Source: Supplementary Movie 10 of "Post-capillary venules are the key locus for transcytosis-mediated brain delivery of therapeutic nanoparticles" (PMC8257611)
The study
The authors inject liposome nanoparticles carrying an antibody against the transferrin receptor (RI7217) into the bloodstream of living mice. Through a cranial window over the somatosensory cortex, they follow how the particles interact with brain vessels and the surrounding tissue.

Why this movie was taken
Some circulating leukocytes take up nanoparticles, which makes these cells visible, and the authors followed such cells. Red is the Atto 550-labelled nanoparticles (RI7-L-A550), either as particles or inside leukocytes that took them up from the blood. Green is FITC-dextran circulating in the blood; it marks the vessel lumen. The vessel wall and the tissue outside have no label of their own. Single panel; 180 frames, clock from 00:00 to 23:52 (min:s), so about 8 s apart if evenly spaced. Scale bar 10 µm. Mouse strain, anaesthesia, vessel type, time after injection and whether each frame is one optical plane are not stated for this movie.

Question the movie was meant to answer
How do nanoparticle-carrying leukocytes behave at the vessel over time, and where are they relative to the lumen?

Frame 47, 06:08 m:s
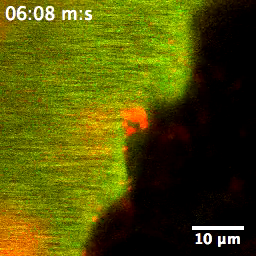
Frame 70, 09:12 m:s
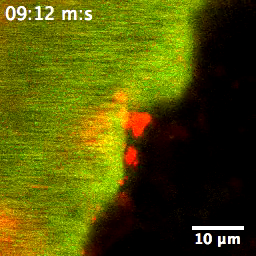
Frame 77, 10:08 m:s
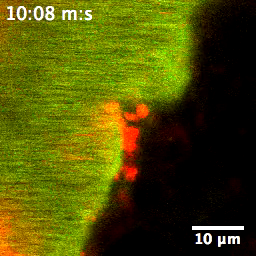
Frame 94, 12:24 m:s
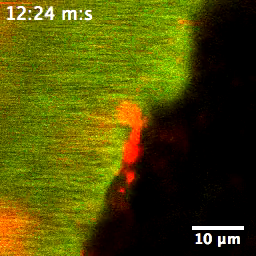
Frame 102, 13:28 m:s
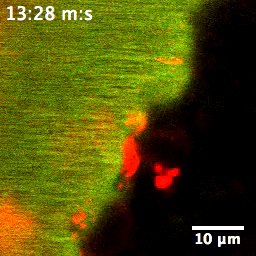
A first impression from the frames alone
The endothelium lifts into a dome, and its own bound nanoparticles report the movement. Seen: the lumen margin and the nanoparticle spots on it bow inward by about 2 µm, and by more than 4 µm near the front by 12:24. The margin settles back near 13:20 and 15:12 and lifts again at 15:44-16:08, when spots draw into a thin line over a dark pocket with little cargo in it. Established: in other venules, emigrating neutrophils can be enclosed by endothelial domes. Inference: wall-bound nanoparticles act here as accidental position markers for an unlabelled endothelium, and show prolonged, reversible separation from the layer beneath at a brain vessel.

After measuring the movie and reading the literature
Leukocytes beneath a brain venule's lining may lift it
At one brain vessel in one movie, the edge of the bloodstream was pushed 2–3.5 µm inward where white blood cells were leaving, and one nanoparticle stuck to the wall moved in, out and in again with it, as expected if the cells slide under the inner lining.

The test that would decide this cannot be run here: no endothelial or basement-membrane label exists and there is one apparent plane. The evidence is one wall segment in one mouse, with two episodes.

A leukocyte leaving a venule passes the endothelium, then the basement membrane and pericyte sheath, and may crawl between them, as shown in muscle and lymph-node venules. Does this movie show the endothelium being lifted by such cells?

The inward movement of the margin is real. It was still to about 0.1 µm for 22 frames; the whole wall then crept inward by up to 1 µm, which I subtracted. Downstream of the bend the margin moved in 1.6 µm by 06:08, nearly returned by 06:32 and moved in again. By 12:24 the net lift near the front was 3.4 µm. As a cell left into the tissue, the front fell to 0.6 µm. The upper segment settled only by 15:28 and rose again by 16:08. The segment never lay flat as a whole after 13:20.

The spots are weaker evidence than I first wrote. Of five persistent wall spots, one could be followed through the first lift. It moved in, out and in again with little movement along the wall, and left nothing at its old place. A second track moved inward later but slid about 2 µm along the wall, so it may be cargo. Correlation with the margin does not help, because control walls correlate nearly as well. What separates them is size: the local margin swung 1.3-1.5 µm, six of six control segments 0-0.14 µm. The paper also shows that particles move within endothelium, so they are imperfect markers.

If a luminal cell only displaced plasma, a wall spot should stay behind. In the one such passage measured in Movie 7, it did. In the main movie, cargo passes on the tissue side of the followed spot. I favour endothelium lifted over leukocytes, at 0.7. Crawling beneath the layer fits better than a dome closed over an adherent cell, but that choice is inferred. The red line of the second lift may be residue of cargo.

The source text reports only that such cells crossed; Supplementary Fig. 1 and Figs 5 and 6 do not show the lifting. The nearest paper opened, on cremaster neutrophils held beneath endothelium, already has the kind of event. What remains new is a measured, partly reversible time course at one brain venule.

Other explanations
(1) Luminal leukocyte displacing plasma, endothelium flat. For: no wall label; luminal cells exclude dextran. Against: in one Movie 7 passage the wall spot stayed; here the followed spot moved to the luminal side of the pocket. About 0.15.
(2) Particle picked up by, or cargo left on, the crawling cell. For: the second spot track slides along the wall with possible cargo; the red line of lift 2 appears as a cargo body moves off. Against, lift 1: the followed spot was at the wall for 35 frames first and did not travel on with the cell. About 0.08 for lift 1, about 0.3 for lift 2.
(3) Whole-wall motion or drift. The control wall moves in step, but with only 0.16 of the local size; about 1 µm slow narrowing subtracted. Cannot explain the local lift; under 0.02.
(4) Focus change. For: small synchronous control motion; tissue-pattern correlation declines slowly, 0.97 to 0.92 over f36-61. Against: it shows no jump and return at f46-51. About 0.04.
(5) Cell-free plasma blister. Against: pocket dim green and later filled with cargo. About 0.02.

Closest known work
Nearest: PMC6456621 (passages read), cremaster, two-photon and electron microscopy: neutrophils stay between endothelium and basement membrane for over 20 min and several leave by one exit. Same: subendothelial dwell. Differs: muscle; no displacement time course in the passages read.
PMC2250804 (passages read), cremaster: endothelial domes cover 72% of adherent wild-type neutrophils. Same: endothelium over a leukocyte. Differs: chemokine-stimulated muscle, endothelium intact beneath the cell.
PMC9672103 (passages read): sub-endothelial crawling along pericytes in TNF-stimulated venules.
PMC9715433 (passages read): crawling in the perivascular channel of lymph-node venules, shared crossing sites.
PMC7753044 (passages read): neutrophil crossing in inflamed mouse brain; no wall displacement in the passages read.
PMC4256476 (passages read): brain venule lumen narrowed by arrested luminal leukocytes, a different cause.
PMC11196655 (opened, only a methods passage returned). PMC8121105 (abstract opening only, not opened).
Left as new: a measured, partly reversible time course at one live brain venule, with one bound particle moving with the margin.

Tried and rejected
Spot-margin correlation as the key evidence: withdrawn, because control walls correlate nearly as well; replaced by the size of the reversal. 'The spots' as a group: narrowed to 1 followed spot of 5. Free spot tracker: jumped onto cargo after about f62 and at f53. Landmark registration: last windows failed and ignored. Movie 7 edge finding: unreliable, replaced by dextran intensity and spot position. Pocket green: cannot separate trapped plasma from blur. Full settling at 13:20 and 15:12: not supported.

